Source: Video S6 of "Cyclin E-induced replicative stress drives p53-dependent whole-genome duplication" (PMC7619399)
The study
The authors use cultured human cells to ask how cyclin E expression and replicative stress affect the cell cycle and DNA content, and what p53 does in this. They use live imaging, flow cytometry and immunoblots.

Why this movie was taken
It goes with the experiment in which hTERT-RPE1 cells (untransformed retinal epithelial cells, wild-type p53) are treated with 0.5 µM aphidicolin, a DNA polymerase inhibitor, then released from it. The line carries doxycycline-inducible cyclin E1 and the FUCCI(CA)2 reporter. Nuclear colours: red only (mCherry-Cdt1 fragment), G1; green only (mVenus-geminin fragment), S; both (yellow/orange), G2. Grey is transmitted light. Images were taken every 20 min with a 20x objective; the printed clock (h:min:s) reads 00:00:00 in the first frame and 95:40:00 in the last. Scale bar 30 µm. The caption gives only the video number, so it is unsure whether doxycycline is present throughout, or whether conditions with and without it are shown one after the other with the clock restarting.

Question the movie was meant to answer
What do the cells do after release from aphidicolin, and does cyclin E expression make a difference?

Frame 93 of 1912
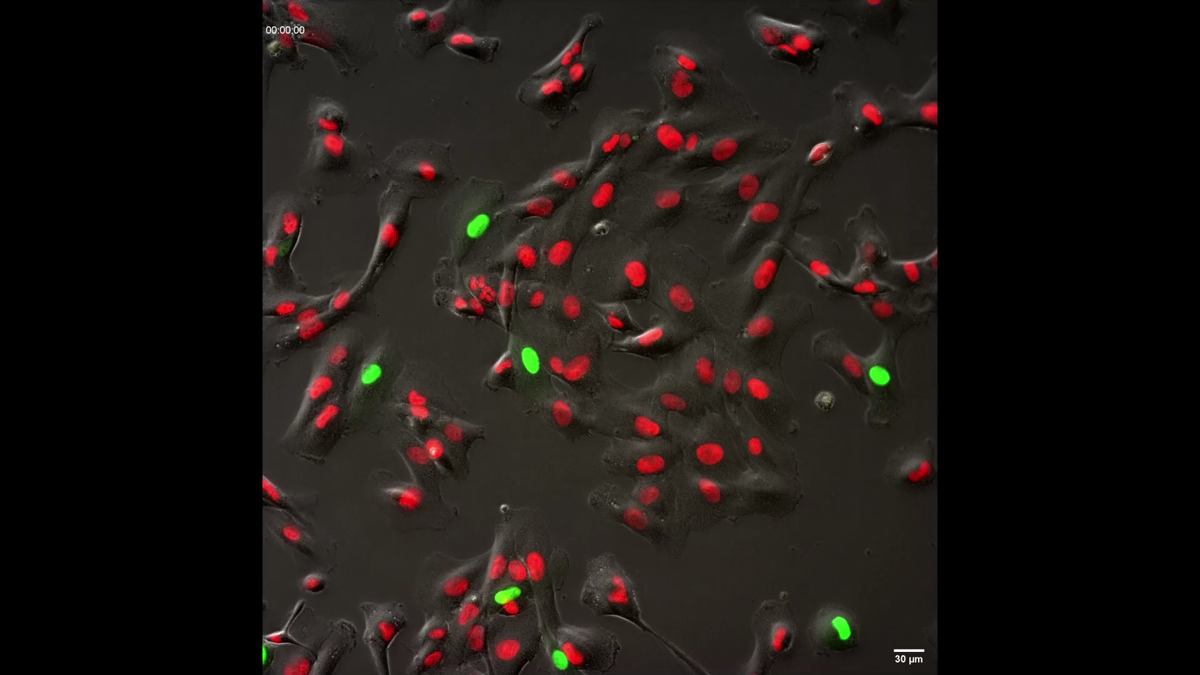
These are untransformed RPE1 epithelial cells whose cell-cycle position is read from two degradation reporters. The Cdt1 fragment builds up in G1 and is destroyed by CRL4-Cdt2 once replication begins. The geminin fragment is destroyed by APC/C-Cdh1 in G1 and accumulates from S phase, so G2 nuclei carry both. Cyclin E1 with CDK2 normally drives S-phase entry, while p53, through p21, can restrain CDK2 after damage. The opening title names only release from 0.5 µM aphidicolin, with no doxycycline, so these cells should have endogenous cyclin E alone.

At clock zero, presumably around release, most cells hold a G1-type state: nearly all of roughly a hundred nuclei carry only the Cdt1 fragment. About eight contain only geminin, placing them in S, and no clear double-positive G2 nucleus is visible. The population is therefore not simply stalled in S. Some cells may have been held in G1 by p53-p21, but many probably left S/G2 without dividing: in the study's companion movie of RPE1 cells kept in aphidicolin, geminin-only nuclei fall from about 130 to under 10 while the total number of nuclei does not rise. The reporter shows APC/C and CRL4 activity, not DNA content. Several nuclei are lobed, and one is split into a cluster of pieces, probably reflecting earlier faulty mitosis or, for the cluster, cell death.

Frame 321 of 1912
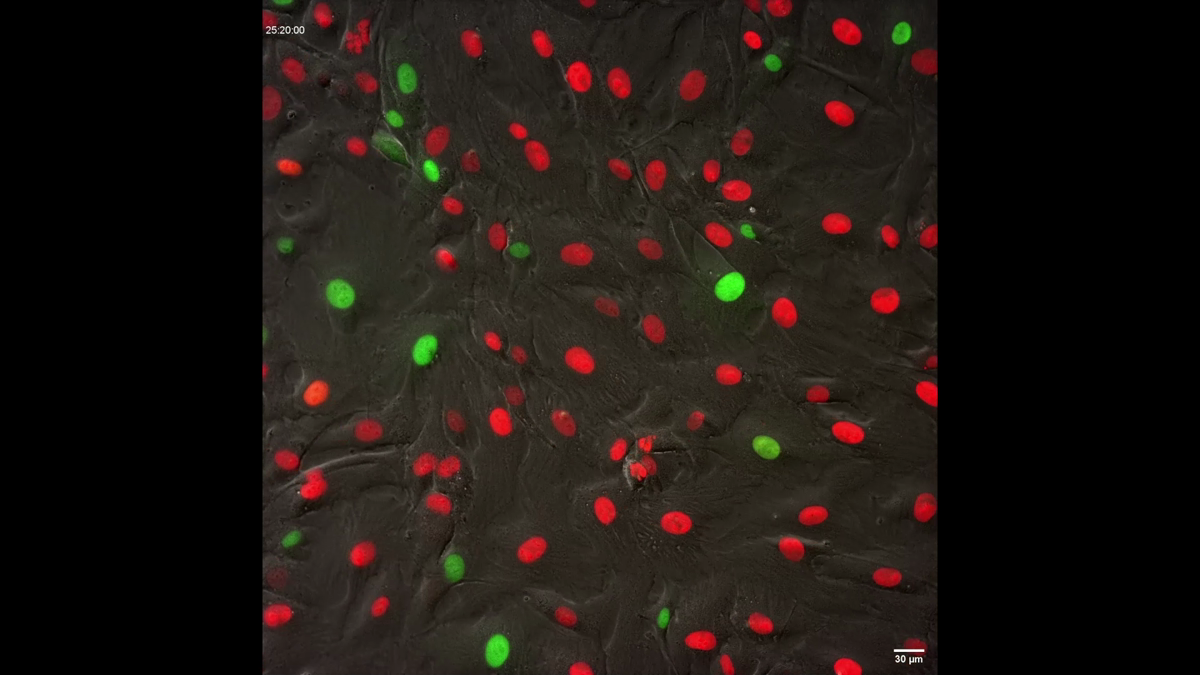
Most cells caught in S/G2 at release finish the cycle by dividing, and only later does a subset of the arrested cells re-enter it. All initial geminin is gone by about 9 h. At least four geminin-filled cells round and become touching pairs between 3 and 7 h 20 min, leaving weak Cdt1-positive daughters, as expected when CDK1 drives mitosis and APC/C then destroys geminin. One large nucleus does the opposite: it stays flat and single while geminin fades over about 80 min around 2 h, leaving weak Cdt1 alone. That fits APC/C-Cdh1 switching on in G2, possibly through p53-p21.

From about 13-17 h geminin returns, first mainly in small nuclei that may be recent daughters, and by 25 h about 17 nuclei carry it alone while most still hold only the Cdt1 fragment. One larger nucleus carried both fragments at 17 h, then geminin alone by 21 h. Here double-positive therefore means the G1/S switch, with Cdh1 silenced before replication destroys Cdt1, rather than G2. If such cells had skipped mitosis earlier, this S phase would double their genome again, but DNA content is unseen.

Cells close the gaps by spreading, as nuclei enlarge by about half without becoming more numerous. A fragmented nucleus persists throughout, favouring a surviving multilobed cell over death.

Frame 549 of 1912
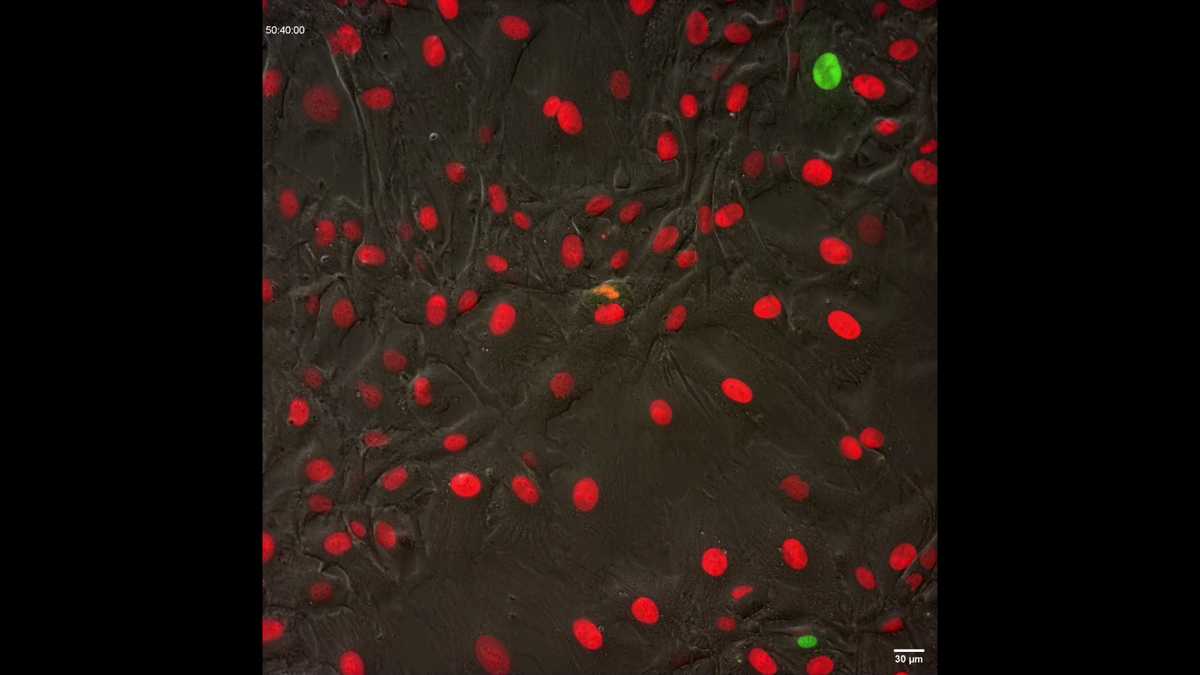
The re-entry wave collapses back into a G1-like state, mostly by division and partly by mitosis skipping. Between about 29 and 39 h several geminin-filled cells round and become touching pairs, and others round and lose geminin within an hour. One such pair at 31 h 40 min spreads into two cells with faint Cdt1, and another forms at 38 h 40 min, so cells with endogenous cyclin E can complete S/G2 and divide.

Two of the largest nuclei skip mitosis instead. Both stay flat and single while geminin fades from about 40 h 20 min, are double-positive by 41 h, and hold only weak Cdt1 fragment by 42 h. This fits APC/C-Cdh1 destroying geminin in interphase, as p53-p21 does in damaged RPE cells in G2 (PMC5418196). If replication was completed, these cells would be tetraploid in G1.

Geminin-positive cells fall from about 17 at 25 h to about four at 43 h and two now, at 50 h 40 min. New entry is rare: one nucleus carried both fragments at 34 h, then geminin alone as it enlarged, supporting the G1/S reading. The central fragmented cluster has become compact and double-positive, so death is more plausible there than survival.

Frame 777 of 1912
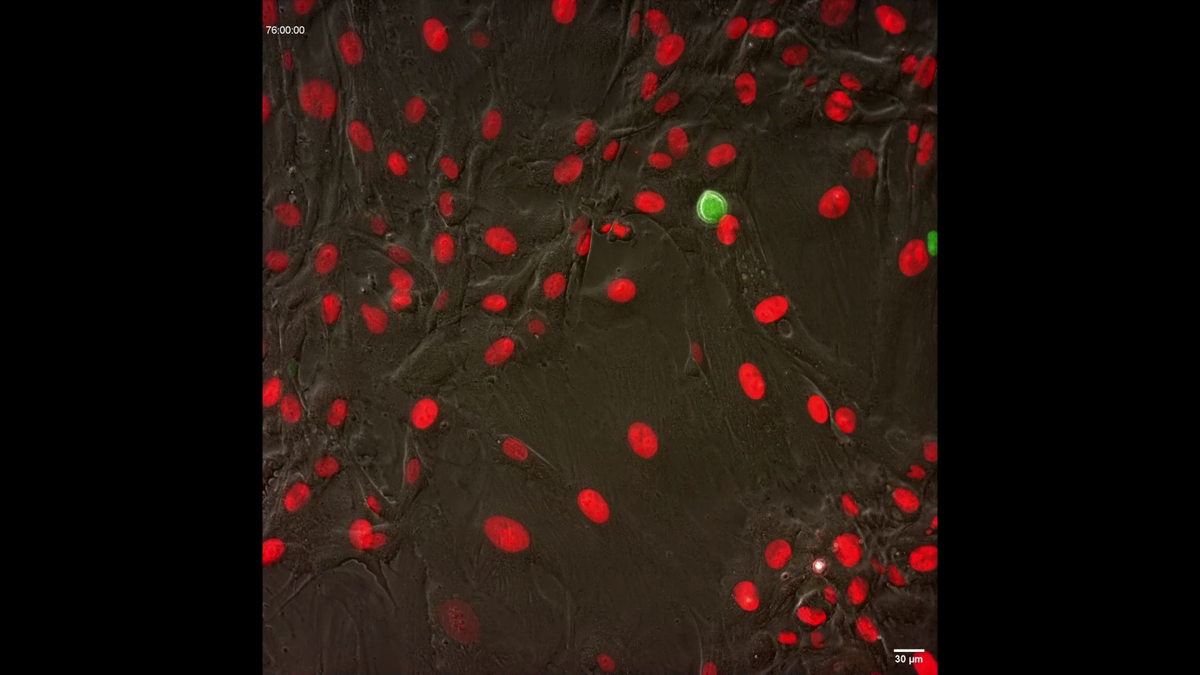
The population remains in a durable G1-like arrest, but the few cells still cycling show two different exits from S/G2. Two large nuclei skip mitosis. The one still holding geminin at 50 h 40 min fades while flat, is faintly double-positive at 52 h and carries only weak Cdt1 by about 53 h. An even larger nucleus carries both fragments at 57-59 h, geminin alone at 61-70 h, both faintly at 72 h, and only faint Cdt1 fragment from about 73 h. Each stays a single nucleus with no daughter beside it. Cdt1 probably returns as replication ends, before APC/C-Cdh1 clears geminin, so these nuclei would be in G1 with doubled DNA. The second double-positive state means not every such nucleus is at G1/S.

A smaller cell instead enters mitosis. It gains geminin by 64 h, brightens, spreads it through its body at 75 h 20 min and rounds by 76 h, as after nuclear envelope breakdown. Division is not yet visible.

The fragmented cluster loses geminin by 64 h but keeps Cdt1, so the case for death is weaker than I suggested. Cyclin E's contribution remains untestable here.

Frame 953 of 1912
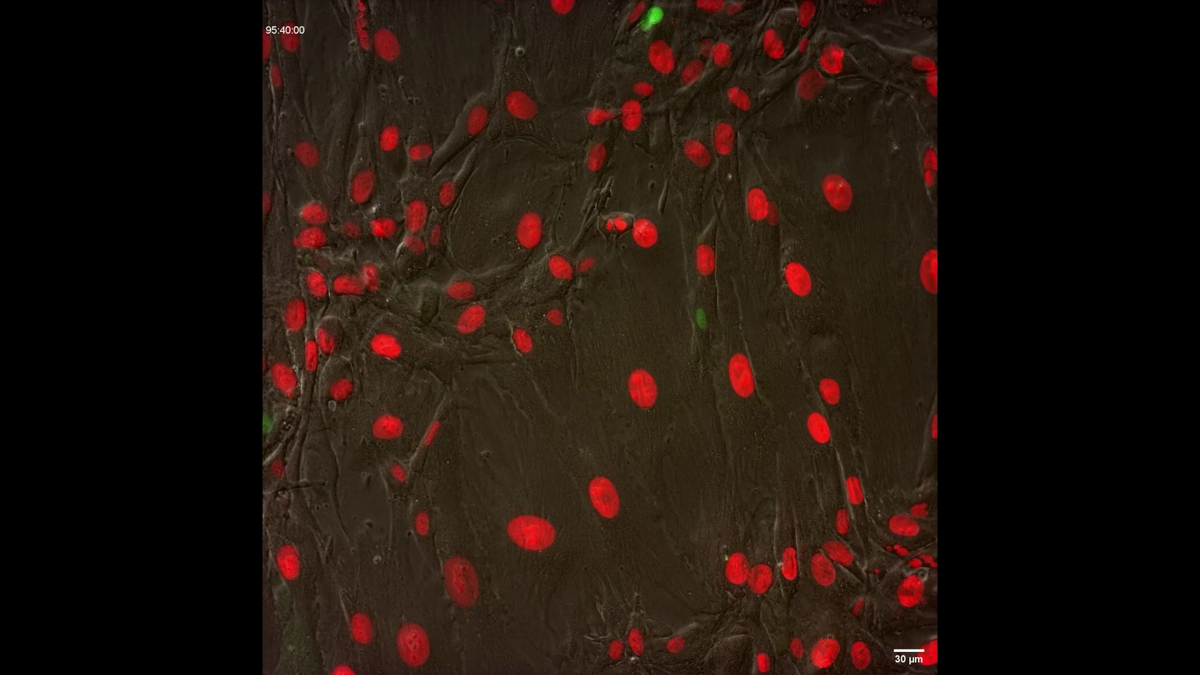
By 96 h the arrest still holds: nearly every nucleus keeps the Cdt1 fragment alone, as expected if p53-p21 keeps CDK2 inactive, though p21 is not measured. The number of nuclei stays near a hundred, as at release. The very large nucleus that skipped mitosis regains Cdt1 and stays single for about 20 h, supporting a lasting G1 state, presumably with doubled DNA.

A few cells still slip into S phase. One turns from Cdt1 alone to faintly double-positive at 89 h, then carries geminin alone and brightens by 94 h, consistent with Cdh1 inactivation followed by CRL4-Cdt2 destroying Cdt1. A small nucleus also switches from weak Cdt1 to geminin alone after 93 h, so small cells retain some capacity to cycle.

The cell rounded at 76 h loses its geminin by 77 h while still one round body, then leaves only faint Cdt1-positive patches by about 78 h. APC/C has acted, but two daughters are not resolved, so division and slippage both remain possible. The clock has reached its stated end halfway through the movie, so a second condition probably follows, finally allowing a comparison.

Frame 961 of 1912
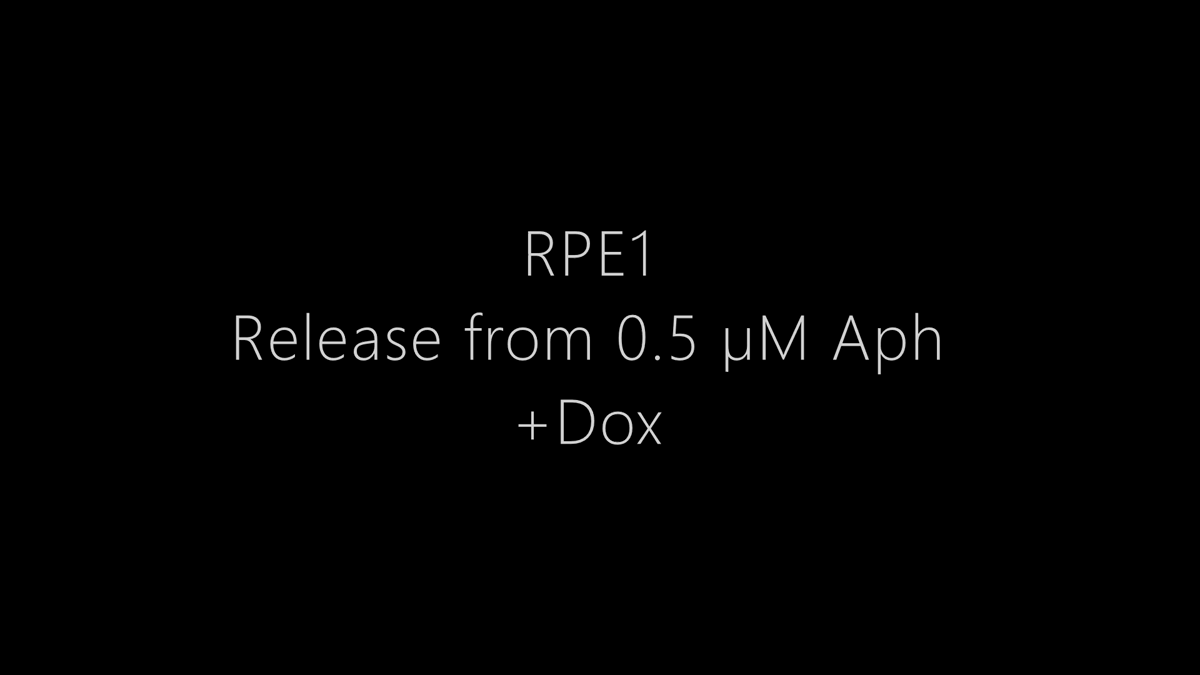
No cells are visible here; the movie now turns to a second RPE1 population, labelled as released from 0.5 µM aphidicolin with doxycycline, so cyclin E1 should be induced. The first half, titled with the same release but no doxycycline, was therefore the uninduced control. Its lasting G1-like arrest, its brief re-entry wave near 25 h, its divisions and its mitosis-skipping cells arose with endogenous cyclin E, as responses to aphidicolin that need no cyclin E1 overexpression. The label does not say whether doxycycline was already present during the aphidicolin treatment or was added only at release.

Extra cyclin E1 could act in two ways. By raising CDK2 activity against p21, it might push more Cdt1-positive cells into S phase. It could also add replication stress, and so strengthen p53-p21 and make more cells leave G2 without dividing. The tests are how many nuclei carry geminin at clock zero, and whether they then divide or return to Cdt1 alone as single, enlarged nuclei.

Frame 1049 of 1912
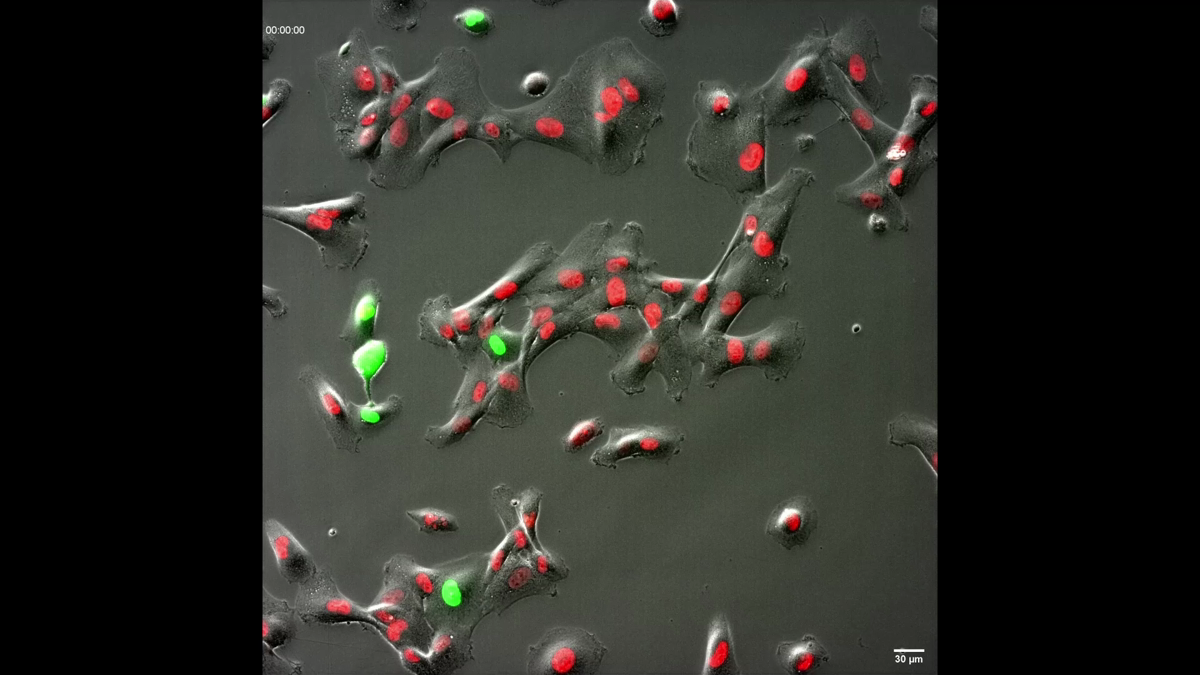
With doxycycline, the population also begins in a mostly G1-like state, so any extra cyclin E1 has not yet put many more cells into S phase. About six or seven nuclei carry geminin among roughly 70-75, most of the rest holding the Cdt1 fragment alone. That is close to the control's eight in about a hundred. Either cyclin E1 had little time to accumulate, or p53-p21 still holds CDK2 in check; neither protein is measured. Cells are sparser than in the control, but seeding could explain that.

One compact, retracted cell has geminin throughout its body, as after nuclear envelope breakdown, so it is probably entering mitosis. Its thin strand reaches a neighbour with an intact geminin-filled nucleus; this looks like a retraction fibre left as the cell rounds, since the cell is still one body. The cell on its other side shows a hint of both fragments, as expected late in G2.

Several lobed nuclei and one fragmented nucleus recur here, probably reflecting earlier faulty mitoses. Their later fate is the real test.

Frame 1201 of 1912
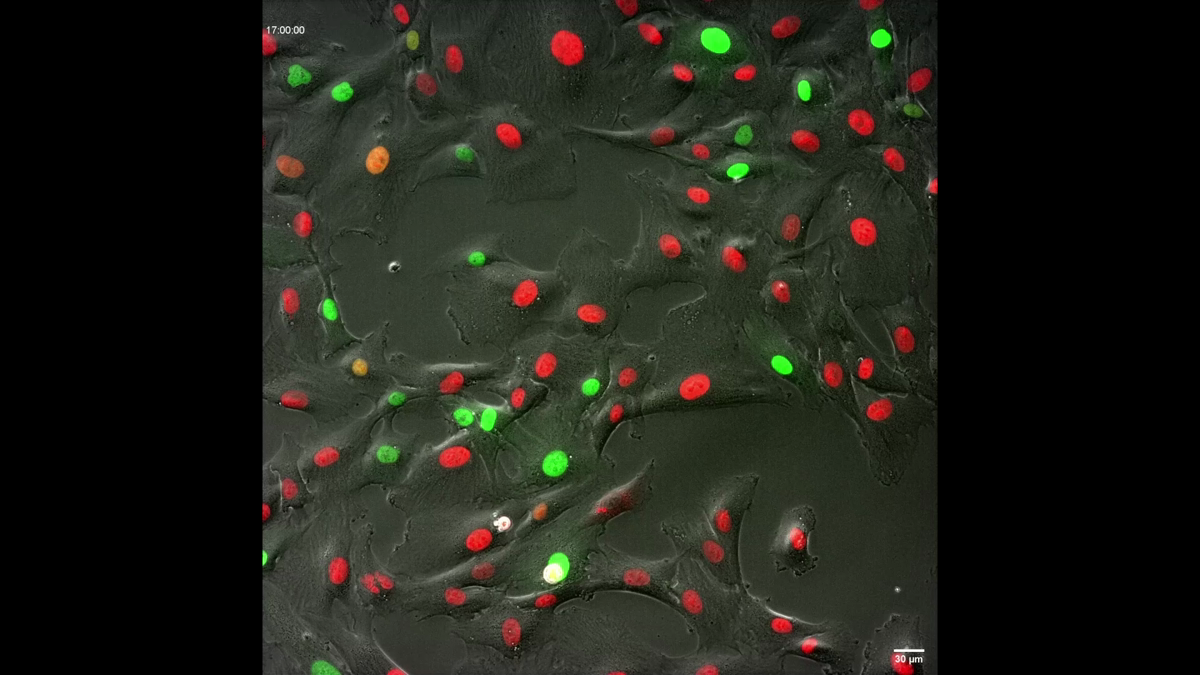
With doxycycline, more and more cells are leaving the G1-like state. Geminin-only nuclei rise from six or seven to about 20 by 17 h, and about six more carry both fragments. Most of the climb comes after 9 h, while many nuclei still hold only Cdt1. This is at least as many as the control had at 25 h, from fewer starting cells. It fits cyclin E1-CDK2 overcoming p21, although lower starting density and cell migration could contribute. One nucleus with both fragments at 14 h appears to be an enlarged geminin-only nucleus by 17 h, as expected at G1/S.

The first divisions come at once. Two isolated geminin-filled cells round and become pairs within about an hour, then spread into daughters with faint Cdt1. By 5 h at least two nuclei among this small group carry geminin, so their G1 lasted only about 4 h, as cyclin E1-CDK2 could cause.

Other exits differ. One large nucleus stays single and keeps geminin for all 17 h, whereas the control's initial geminin-positive cells cleared it within about 9 h. A geminin-filled cell rounds at 14 h, probably entering mitosis. A lobed cell that gains some geminin shrinks and becomes refractile from about 9 h, so it is probably dying.

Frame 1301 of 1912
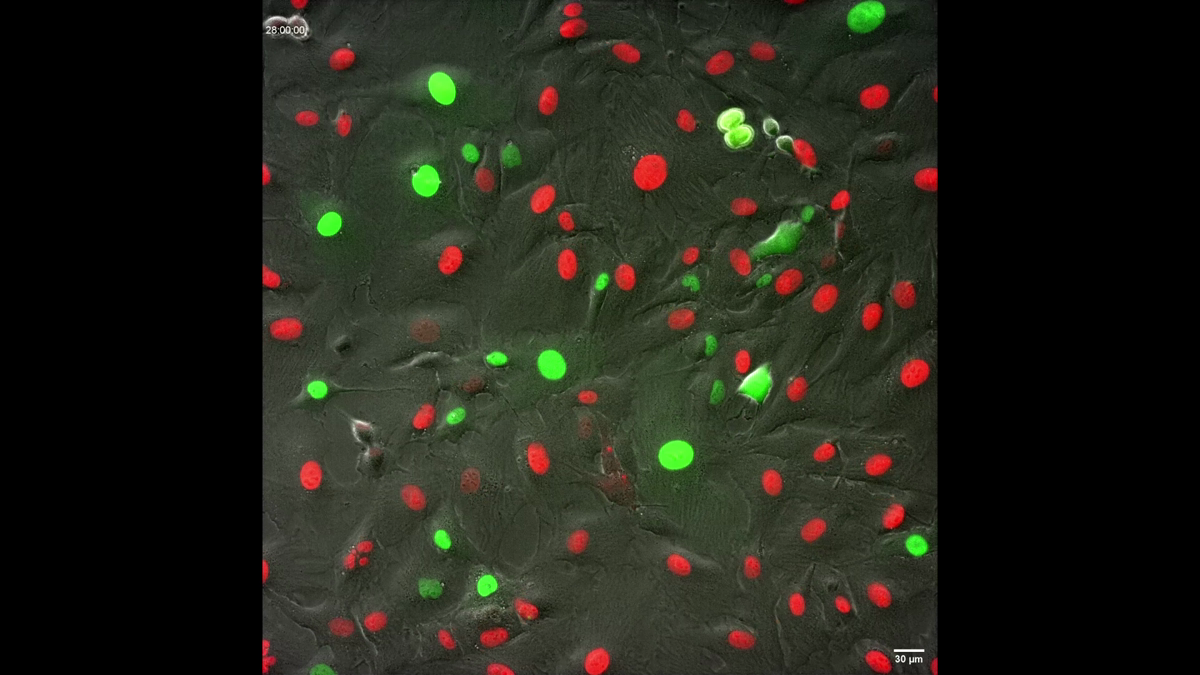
With doxycycline, large S/G2 cells now reach mitosis and divide, as several control cells also did. The large nucleus that kept geminin for 17 h releases it into a contracting cell by 18 h and loses it by 19 h 20 min, leaving two weak Cdt1-positive nuclei. A second large cell entered S near 10 h, more than doubled its nuclear area, rounded at 27 h and is a touching pair at 28 h. A third large cell makes the same passage between 25 and 26 h 20 min. Geminin is still present in some touching pairs, so its loss is completed only as the daughters spread, once APC/C-Cdh1 acts. Cyclin E1-CDK2 may be helping cells past p53-p21.

Skipping also occurs: one large migrating nucleus loses geminin between about 25 and 26 h, becoming faintly double-positive, then faint for Cdt1 alone, still single.

Entry continues, keeping about 22-24 geminin-only nuclei despite these exits. One large G1 nucleus gains geminin from 21 h and loses Cdt1 by 25 h. Whether the divisions are accurate remains unseen.

